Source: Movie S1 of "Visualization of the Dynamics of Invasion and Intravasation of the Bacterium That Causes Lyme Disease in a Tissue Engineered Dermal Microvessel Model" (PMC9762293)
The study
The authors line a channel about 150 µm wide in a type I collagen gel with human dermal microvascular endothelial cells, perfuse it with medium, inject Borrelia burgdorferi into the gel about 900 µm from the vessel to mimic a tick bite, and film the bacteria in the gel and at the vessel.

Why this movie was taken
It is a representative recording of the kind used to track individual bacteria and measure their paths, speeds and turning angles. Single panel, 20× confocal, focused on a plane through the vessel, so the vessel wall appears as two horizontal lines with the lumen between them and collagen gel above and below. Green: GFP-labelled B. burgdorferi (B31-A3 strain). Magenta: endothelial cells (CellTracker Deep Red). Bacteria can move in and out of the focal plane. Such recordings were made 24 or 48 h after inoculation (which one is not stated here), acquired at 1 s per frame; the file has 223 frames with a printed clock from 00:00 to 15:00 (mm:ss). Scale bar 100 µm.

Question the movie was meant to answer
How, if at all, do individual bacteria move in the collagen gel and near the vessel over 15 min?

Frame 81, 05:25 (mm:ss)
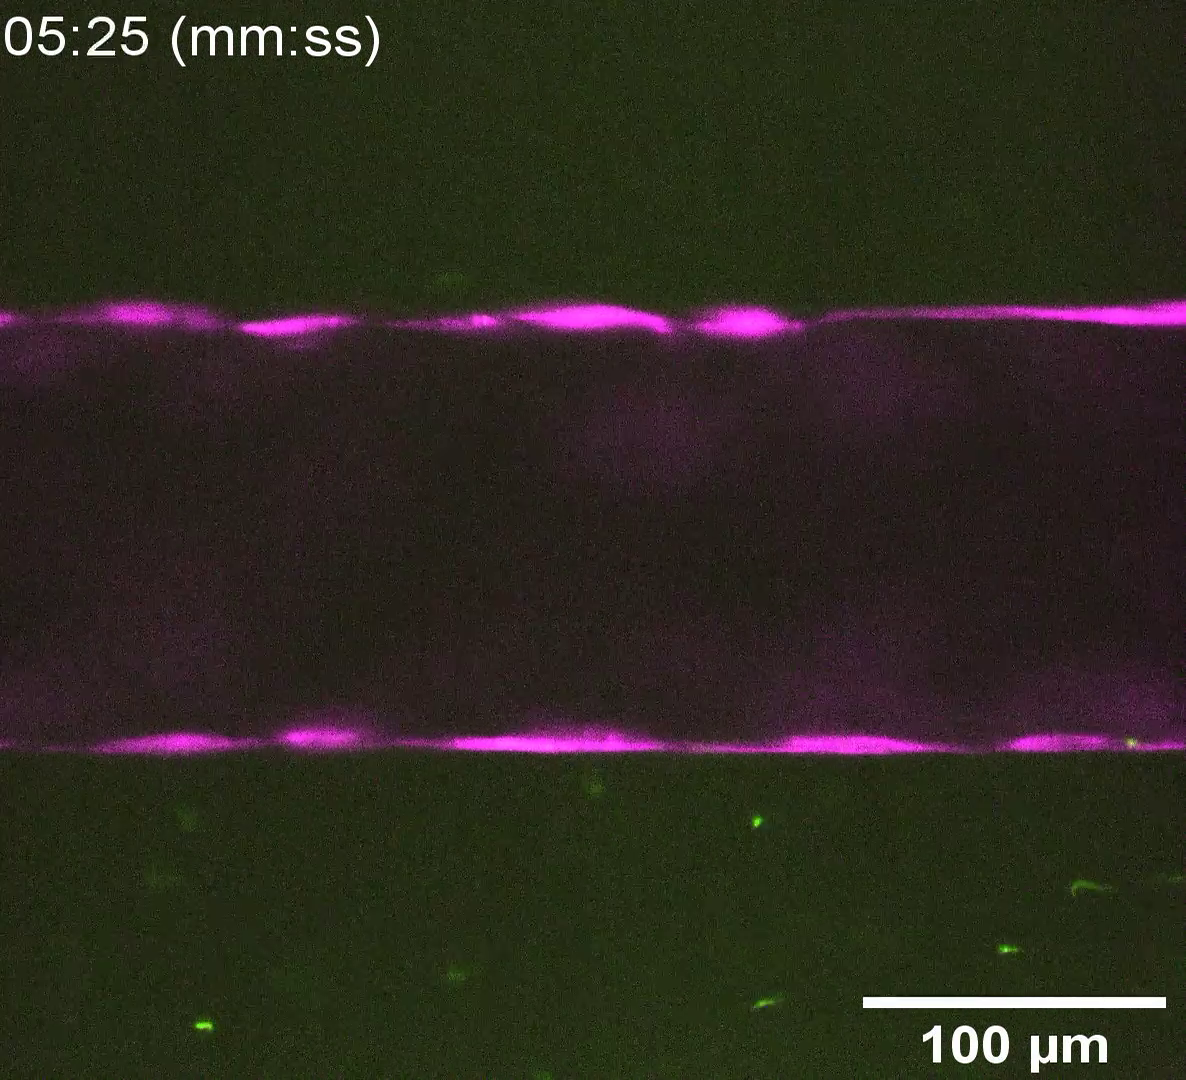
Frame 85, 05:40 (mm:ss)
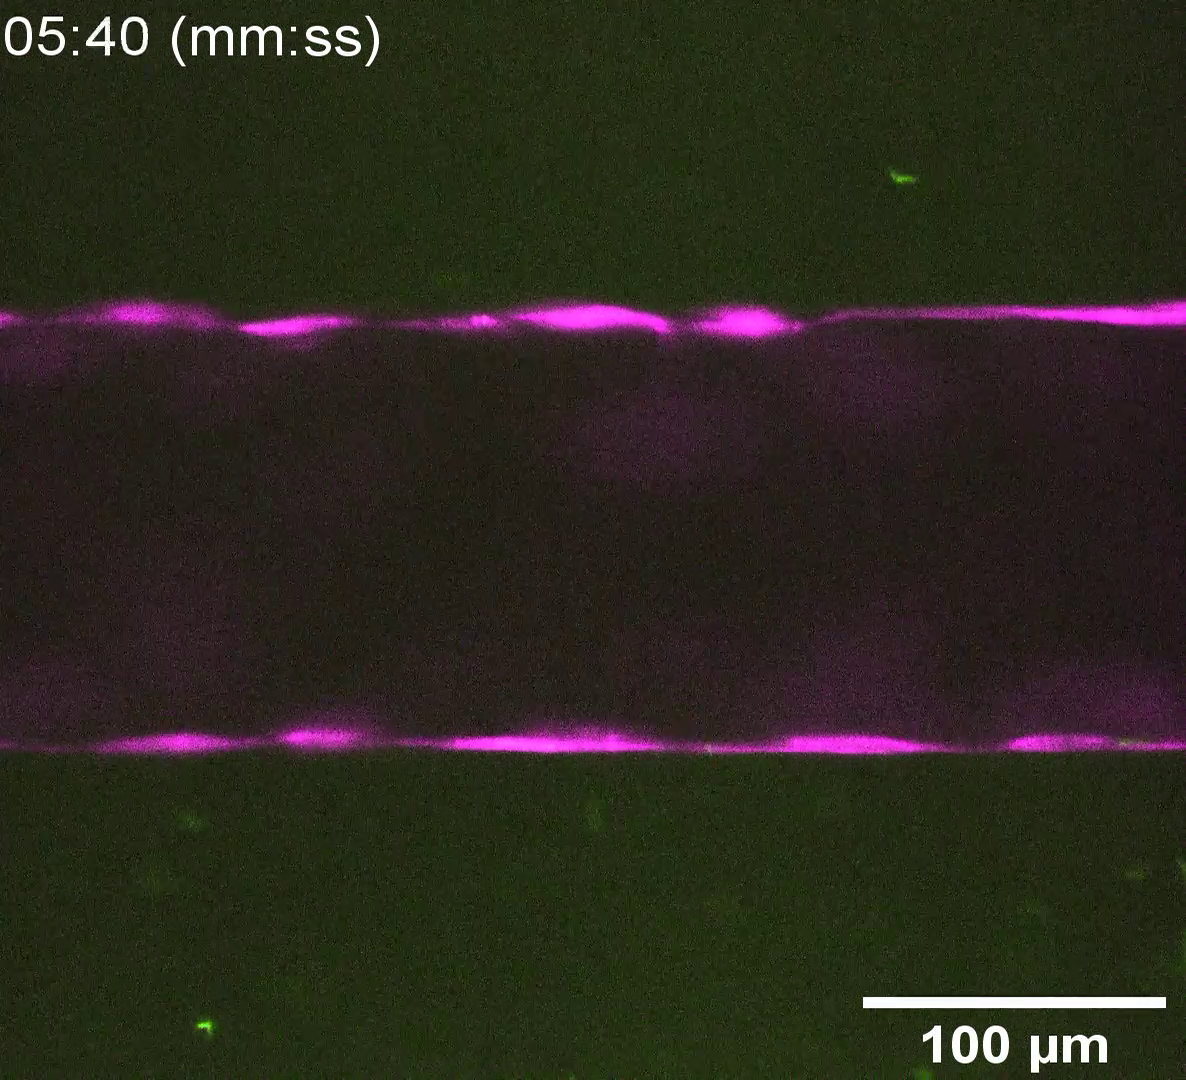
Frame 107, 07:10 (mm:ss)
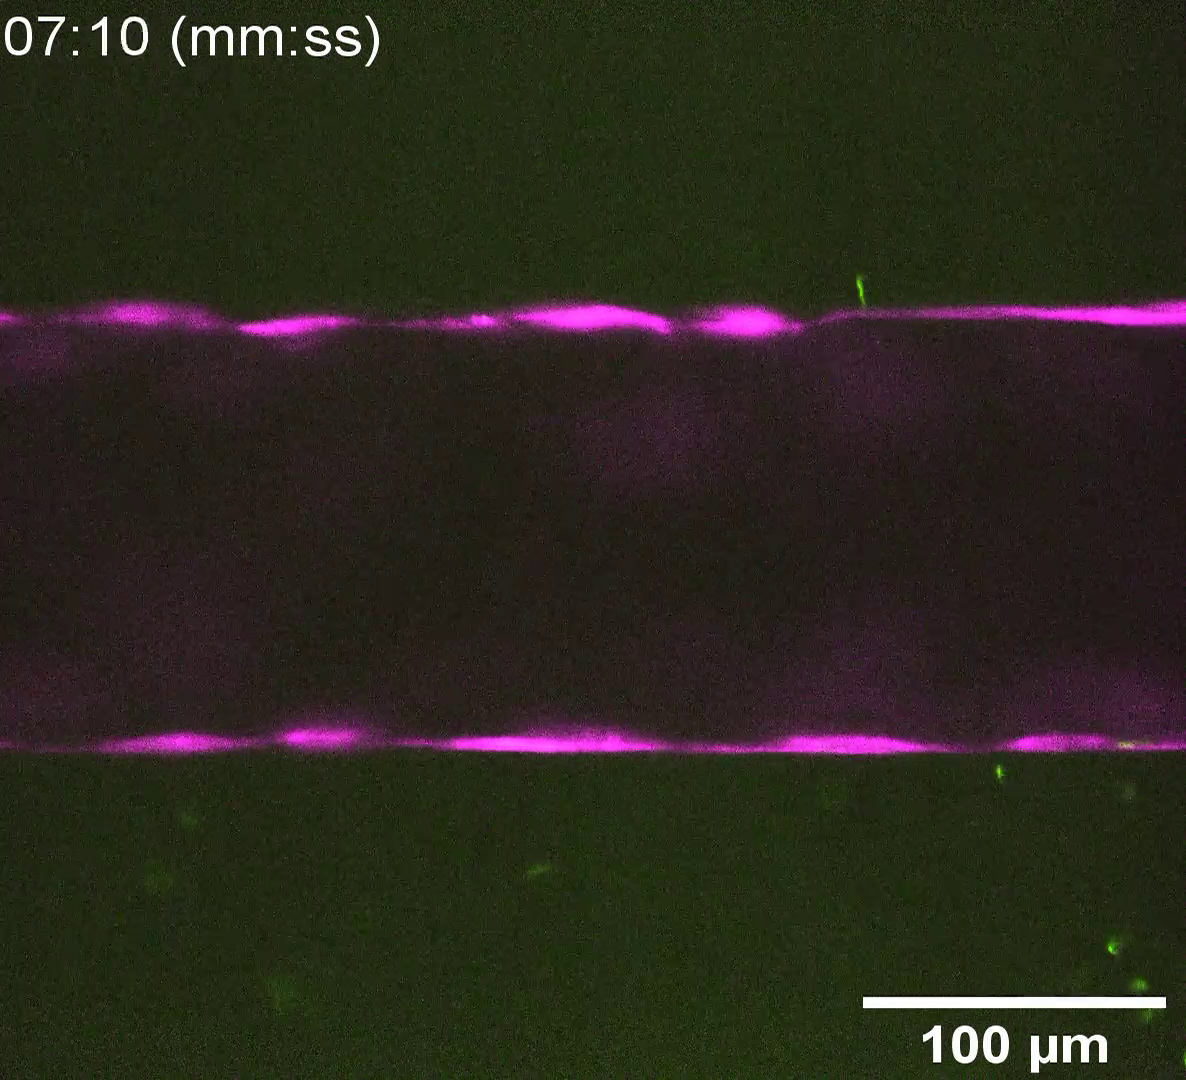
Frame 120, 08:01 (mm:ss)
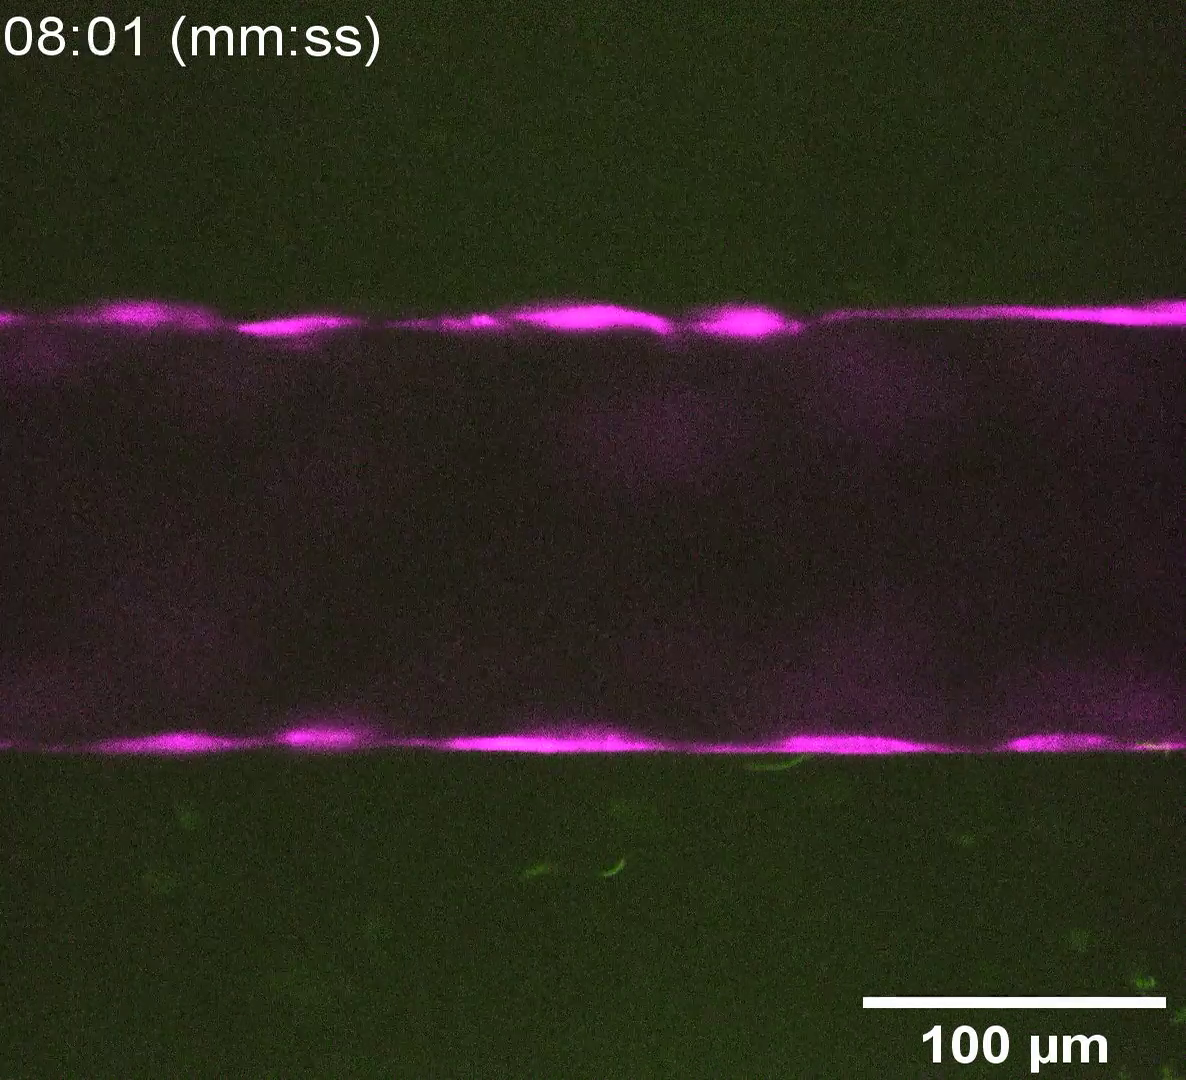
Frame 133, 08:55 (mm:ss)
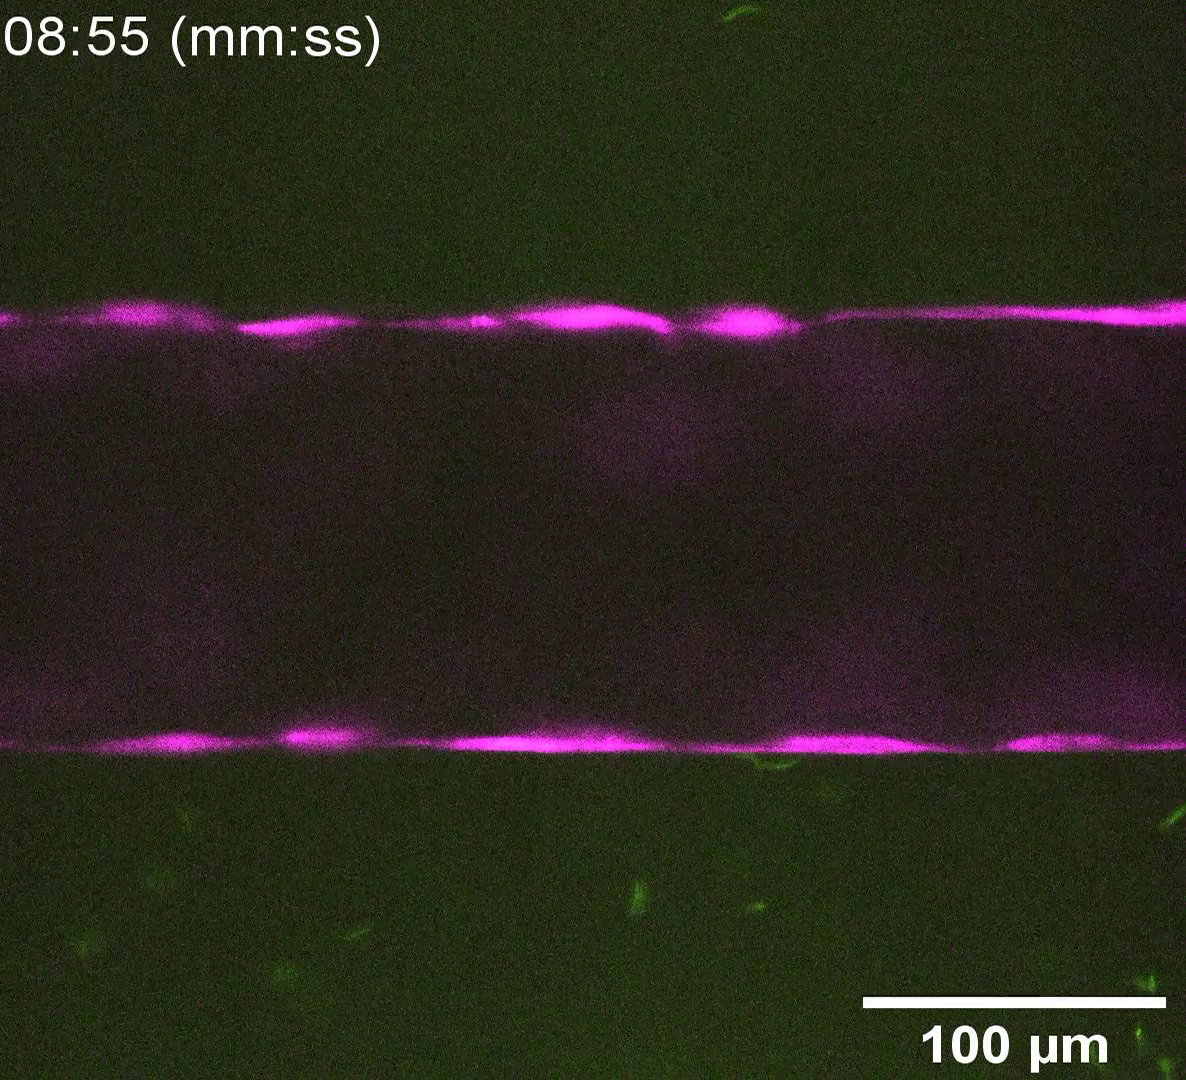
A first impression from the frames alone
A bacterium held level with the endothelial layer for about two minutes swings back out into the gel. Seen: GFP stays at nearly the same spot in the layer from 05:25 to 07:31, one end swings into the gel at 07:35, the body lies along the wall again by 07:40, and the site is empty by 08:15. Inference: insertion from the tissue side may be reversible, so embedding is not necessarily a step committed to crossing. The single abrupt reorientation after a long hold suggests a threshold release, such as a motor reversal or a bond breaking, rather than slow creep. A brief dimming at 06:15-06:25 leaves some doubt about continuous identity.

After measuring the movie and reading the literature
Lyme bacterium lodges in vessel wall, then backs out
In a single event, one Lyme bacterium entered a vessel wall end-first from the tissue, lay level with the wall for about two minutes, and then pushed its ends back out into the tissue before disappearing, with the final exit itself not seen.

This rests on one bacterium in one movie, without 3D imaging, a junction marker or 1 s sampling, and 0 of 5 other movies repeat it.

The event is real. A bacterium probed the outside of one endothelial stretch near the field edge, lying 1-3 µm to the gel side when along the wall. At 05:15-05:20 it bent end-first through the wall, and at 05:25 it was level with it. It stayed until 07:31, 126 s by the printed clock.

Its depth was intermediate: GFP 0.6-1.3 µm to the lumen side of the magenta peak, against about 4-6 µm for cells that had crossed in Movies S4 and S6. Drift was under 1 px and no frames repeat. Focus alone is a poor explanation, since the shift would need defocus well beyond the stated depth of field (inference). Against a special status, the S6 cell sat at a similar depth before it succeeded, and no clear magenta layer covers the held cell. Whether it lay between cells, inside one, or on the luminal face is untested.

Two details change the first reading. The 'dimming' at 06:15-06:25 is movement: the body slid 4-6 µm along an oblique track and came back. That supports one identity and removes the single abrupt release. And the exit was not one swing: the left end pointed into the gel at 07:35, the opposite end about 20 µm away at 07:40, and the body stayed across the wall until 08:10. At 08:15 the site was empty and a blurred patch sat in the gel. Return to the gel is likely but was not seen; loss to the lumen between frames remains possible. Motor reversal and bond breaking were not tested.

In 2 of 5 other movies (S5, S6) ends enter the wall and pull back before crossing, by eye, and Fig S5c shows a similar arched body. All five were chosen as successful, so they cannot measure failure.

The paper reports insertion, back-and-forth search in 14 of 19 crossings and intravasation after 2.3% of contacts, and calls insertion a prerequisite. No failed long insertion appears in the parts read. Moriarty 2008 described embedded stationary cells and long reciprocal motion in the opposite direction, and left open whether stationary adhesion is obligate.

So reversible insertion is partly supported by one event; threshold release is not. It is a new instance of known behaviour, worth a dwell-time count in the raw recordings.

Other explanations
1) Passed a junction, lay flat on the luminal face, then came back or threaded two holes, about 0.15. For: GFP is lumen-side of the thin magenta sheet and no clear second magenta layer covers it. Against: only about 1 µm deep versus 4-6 µm for known luminal cells under flow.
2) Outside the wall throughout, seeming inside because out of plane or in a local fold, about 0.1. Against: for a 75 µm-radius vessel a 2-3 µm inward shift needs about 18-20 µm defocus (geometry, inference), beyond the stated ~4.3 µm depth of field, yet the body is bright and sharp. A fold is not excluded.
3) Two different bacteria, about 0.08. For: 4-5 s gaps. Against: old site empties as the new body appears; similar extent (16-18 µm held, 15-20 µm after); f94-96 and f116-119 share a track.
4) Reversible insertion but final loss into the lumen, about 0.2-0.25 as an end state (overlaps the others). Against: an end in the gel at f121 and a gel-side blur at f123; that blur could be another bacterium.
5) Drift, splicing or channel shift, below 0.02.

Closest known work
Nearest opened: PMC2408724, Moriarty 2008. Same: B. burgdorferi embedded in the vessel wall (79% of stationary adhesions, partly or fully, in the PECAM-1 layer); long middle phase of reciprocal motion with little net movement; 22 of 30 emigrating cells fully escaped; states it is unknown whether stationary adhesion is an obligate step. Differs: lumen-to-tissue direction in mouse skin, and no return to the side of origin in the passages read. Left as new: tissue-side entry, a 2-min pause and probable return, in 1 event.
PMC9762293 (opened, source): same system, insertion, search and tethering; follows successful crossings.
PMC11792520 (opened by keyword): internalisation as an intermediate of transcellular crossing in human microvascular cells; no live reversal in passages read.
PMC12061299 (opened by keyword): blood-brain barrier microvessels perfused with bacteria; no returning cell in passages returned.
PMC7434897 (abstract only): Leptospira at a gel border; inserting one end increases switching.
PMC12546650 (abstract only): volume EM of Borrelia penetrating lymphatic endothelium, static.

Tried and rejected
First crops missed the wall through a coordinate error. One script failed on an import; another ran out of memory after the drift check. Kymographs of lumen, wall and gel-side bands on both walls found no second bright hold; fainter contacts at x about 740-810, f110-150, sit mainly in the gel-side band. A first offset measure picked up background columns in S4 and S6 and was replaced by a largest-object measure; its S5 values are noisy and S5 retraction is judged by eye. Search for a magenta layer over the GFP: none clear, limited by colour bleed; this slightly favours the luminal-face rival. S6 depth before crossing overlaps the hold, so depth alone does not mark failure. Threshold release rejected because of the earlier slide and return.

